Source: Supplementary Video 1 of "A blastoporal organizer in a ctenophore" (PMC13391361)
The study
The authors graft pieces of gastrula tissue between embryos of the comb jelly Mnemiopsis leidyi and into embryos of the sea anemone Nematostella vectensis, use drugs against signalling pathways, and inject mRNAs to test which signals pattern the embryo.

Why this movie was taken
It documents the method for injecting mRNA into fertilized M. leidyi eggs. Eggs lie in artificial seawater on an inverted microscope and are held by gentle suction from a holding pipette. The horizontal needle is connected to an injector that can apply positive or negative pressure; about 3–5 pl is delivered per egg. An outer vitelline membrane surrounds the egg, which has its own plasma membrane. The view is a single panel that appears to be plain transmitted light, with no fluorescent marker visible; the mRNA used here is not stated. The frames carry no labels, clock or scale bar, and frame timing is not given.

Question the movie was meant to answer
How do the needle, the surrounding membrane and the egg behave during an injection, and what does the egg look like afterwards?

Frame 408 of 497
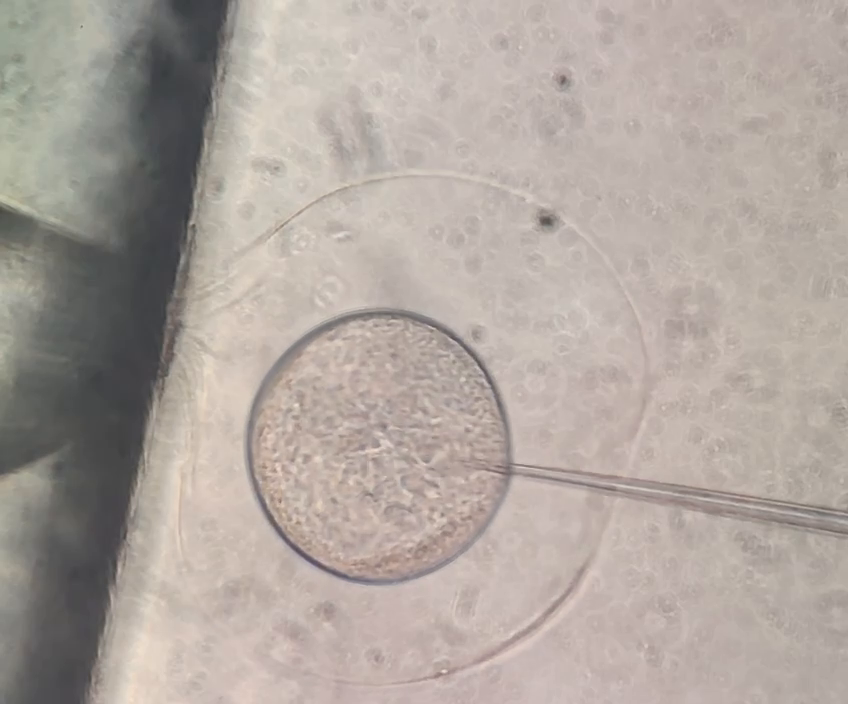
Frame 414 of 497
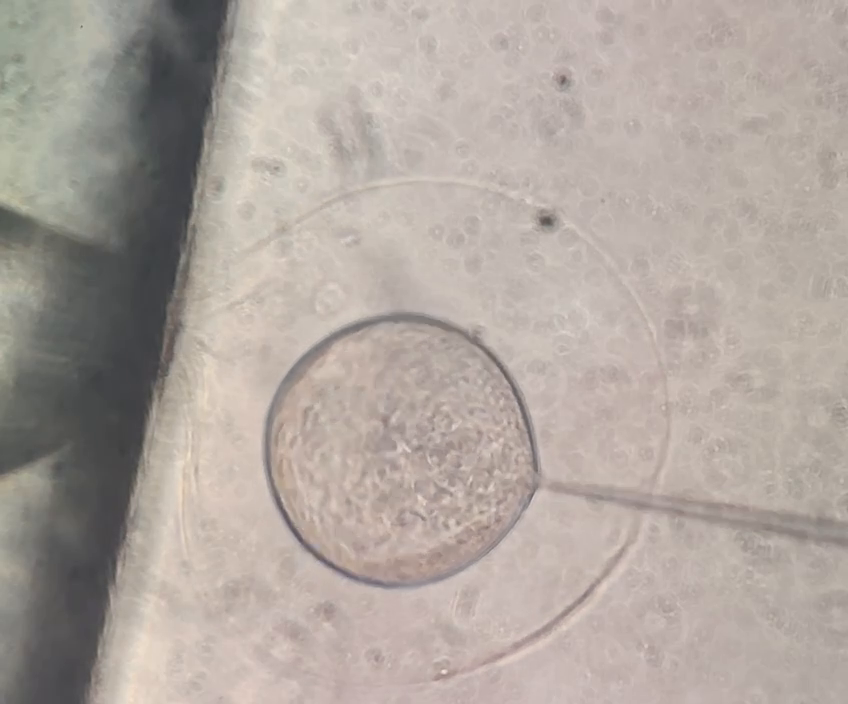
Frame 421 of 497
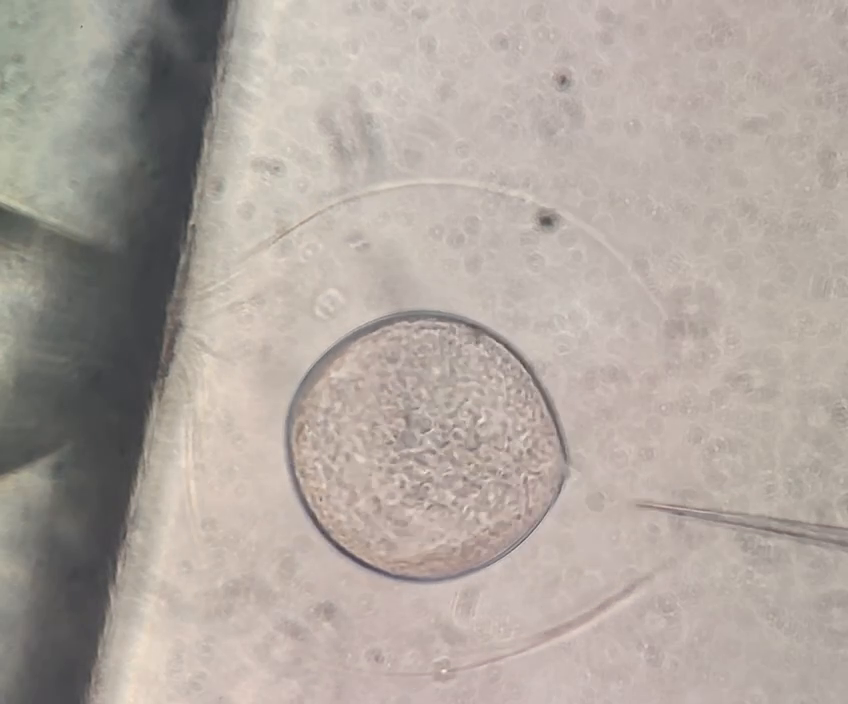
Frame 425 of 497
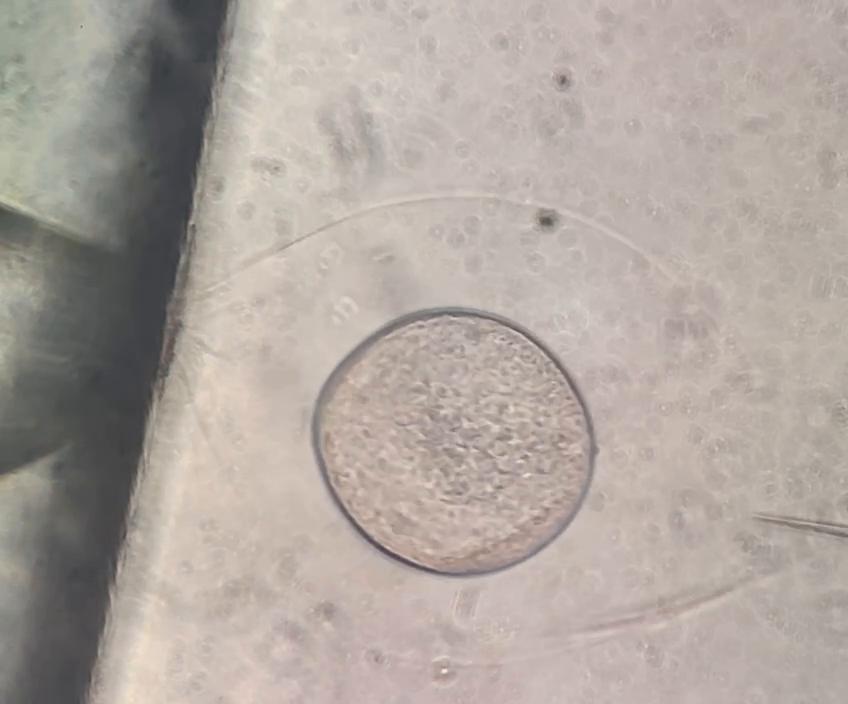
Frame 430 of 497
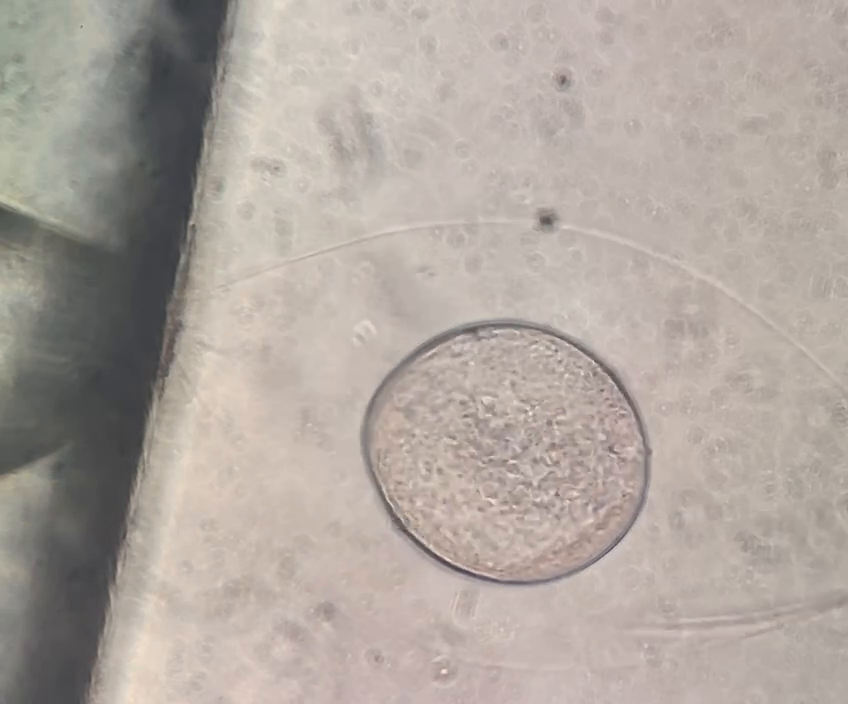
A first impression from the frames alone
Injected fluid branches between yolk vesicles instead of forming a droplet. Frames show a pale pocket opening at the nearly still tip and sending out irregular pale arms (frame 397). By 411 these have become bright branching streaks plus curved arcs that appear to outline rounded bodies. Established: ctenophore endoplasm is packed with membrane-bound yolk vesicles, and a low-viscosity fluid forced into a packed soft medium can finger or fracture it. Inference: the yolk behaves like a jammed packing with weak seams, so mRNA would begin in narrow clefts and could be shared unevenly at the first cleavages. The background does not mention this.

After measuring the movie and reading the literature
Injected fluid branches between yolk bodies, not a droplet
In the one comb jelly egg filmed, a pale pocket opens at the needle tip during injection and at once sends out branching cracks around round yolk bodies, leaving a patch of separated yolk rather than a smooth drop.

This rests on one pulse in one egg. The cause was not tested: there is no dye channel, no needle-only egg and no change of pressure or viscosity.

A comb jelly egg has a core crowded with rounded yolk bodies. The movie shows that core as liquid is forced into it, and the first reader's description holds. With the needle resting in the yolk, nothing happens at the tip through frame 391. A pale patch appears in 392, becomes a pocket by 395, and by 400 has several crooked arms. By 402-412 these are fine bright and dark seams curving round bodies about one fifteenth of the egg's width. Changed area near the tip climbs from about 500 to 11,600 pixels, against 0-75 in two quiet periods.

The change lasts. In all 82 sharp frames sampled from 400 on, central texture exceeds the highest value in 162 sharp needle-in-yolk frames before the pulse. Earlier needle movements in the same egg therefore left no such mark. Some seams on the needle side appear only as the needle leaves, so withdrawal may add to them.

The yolk is also pushed outward during the pulse, farthest near the pocket. That sign is not specific: one of twelve comparison windows, a fast recoil after a push, gave almost the same divergence without branches. The egg's outline grows 2.9%. Part could be relief of the dent, but after correcting for egg shape most of the growth remains, several times the residual scatter. Together with the onset at a still tip, this favours material entering.

The contents of the seams remain inferred. The pocket is no brighter than bright yolk, burst vesicles are untested, and one optical section could make a lumpy cavity look branched. I put branched spread of injected fluid in this egg at about 0.8, and true fracture of a packed yolk, as opposed to seepage, at about 0.4.

The source paper gives a single pulse of about 3-5 pl and a dextran tracer; Fig. 4, Supplementary Figs 1 and 2 and the passages searched show no freshly injected egg. Its eGFP embryo is labelled throughout at 8 h, which lends no support to unequal inheritance. The nearest opened paper, PMC13008352, shows injected fluid permeating the porous cytoplasm of cultured cells. What is left as new is the visible, lasting branching around yolk bodies in one ctenophore egg: a modest new case of a known kind. Imaging the tracer dextran during the pulse, beside a needle-only control, would decide it.

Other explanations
1. Needle motion tearing yolk: in this egg, needle movements within the yolk before the pulse left no raised texture (0 of 162 sharp frames), and the tip is nearly still at onset. About 0.05 for the onset; about 0.3 that withdrawal (405-413) adds late streaks.
2. Refocus or compression artefact: focus blinks change pixel counts and outline but leave no star and no lasting patch. About 0.03.
3. Elastic recoil or dent relief explaining the outward motion and outline growth: one recoil window gives comparable divergence (262-274), so it may contribute; but growth in 391-403 exceeds the dent relation by several residual sd, and recoil explains no clefts. About 0.05 as the whole cause.
4. Aspirated cytoplasm blown back out (suction is used for entry): over entry and settling (210-242) central yolk shows divergence of only -0.011 to +0.011, and no inflow in 355-367 or 379-386. Small uptake is not excluded. About 0.1; it would still be fluid or cytoplasm branching through yolk.
5. Rupture or fusion of yolk vesicles, leaving membrane remnants or released contents: not tested; rounded bodies outlined by clefts favour separation. About 0.15 as main cause.
6. Air or oil: no round high-contrast bubble seen. About 0.01.
Rivals overlap, so these do not sum to one with the main reading.

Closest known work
Nearest opened: PMC13008352 (passages). Same: pressure-driven fluid from a pipette permeates a porous cytoplasm, following Darcy's law, and expands the solid phase. Differs: cultured cells read out by surface beads, no branches and no yolk. Left as new: direct sight, in one ctenophore egg, of branched clefts around yolk bodies that last after the needle leaves.
Other opened passages: PMC7441587 (mRNA plus dextran into uncleaved M. leidyi eggs, protein seen from about 4 h, no bolus behaviour), PMC8607826 (zebrafish oocyte injection and artefacts, no branching), PMC3909359 (DiI injection in Mnemiopsis, no bolus behaviour). Opened for egg size only, without result: PMC4811168, PMC3162597.
Not opened, abstracts only: PMC10220059 and PMC10844239, fluid fingering in grains and foam; same physical kind, not in an egg.
Ten searches found no report of branching fluid in egg yolk, but they cover only titles and abstracts of open papers; injection manuals and older ctenophore work may be missed.

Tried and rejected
Divergence as a specific sign of injection: rejected as sole evidence, because 1 of 12 comparison windows (262-274, fast recoil) gave 0.116 against 0.129 in the pulse. Raw outline growth: replaced by growth beyond the pre-pulse dent relation. Colour and brightness as signs of fluid: R-B drop 86 px or fewer; pocket RGB (209,193,186) close to the brightest yolk (207,191,182). First egg segmentation returned nothing, replaced by a rim fit. Ridge counting missed visible arms. Front radius stayed 51-60 px in 394-402, threshold-limited, so no growth law is claimed.
Delivered volume: final outline is +3.8% in area over the start (55,423 to 57,548 px), which for similar spheres is about 5-6% in volume. For an assumed 150 µm egg (no scale bar, no size found) that is of order 100 pl, far above the stated 3-5 pl. Depth, flattening, rotation and water entry are unknown, so this is a lead only and is not claimed.

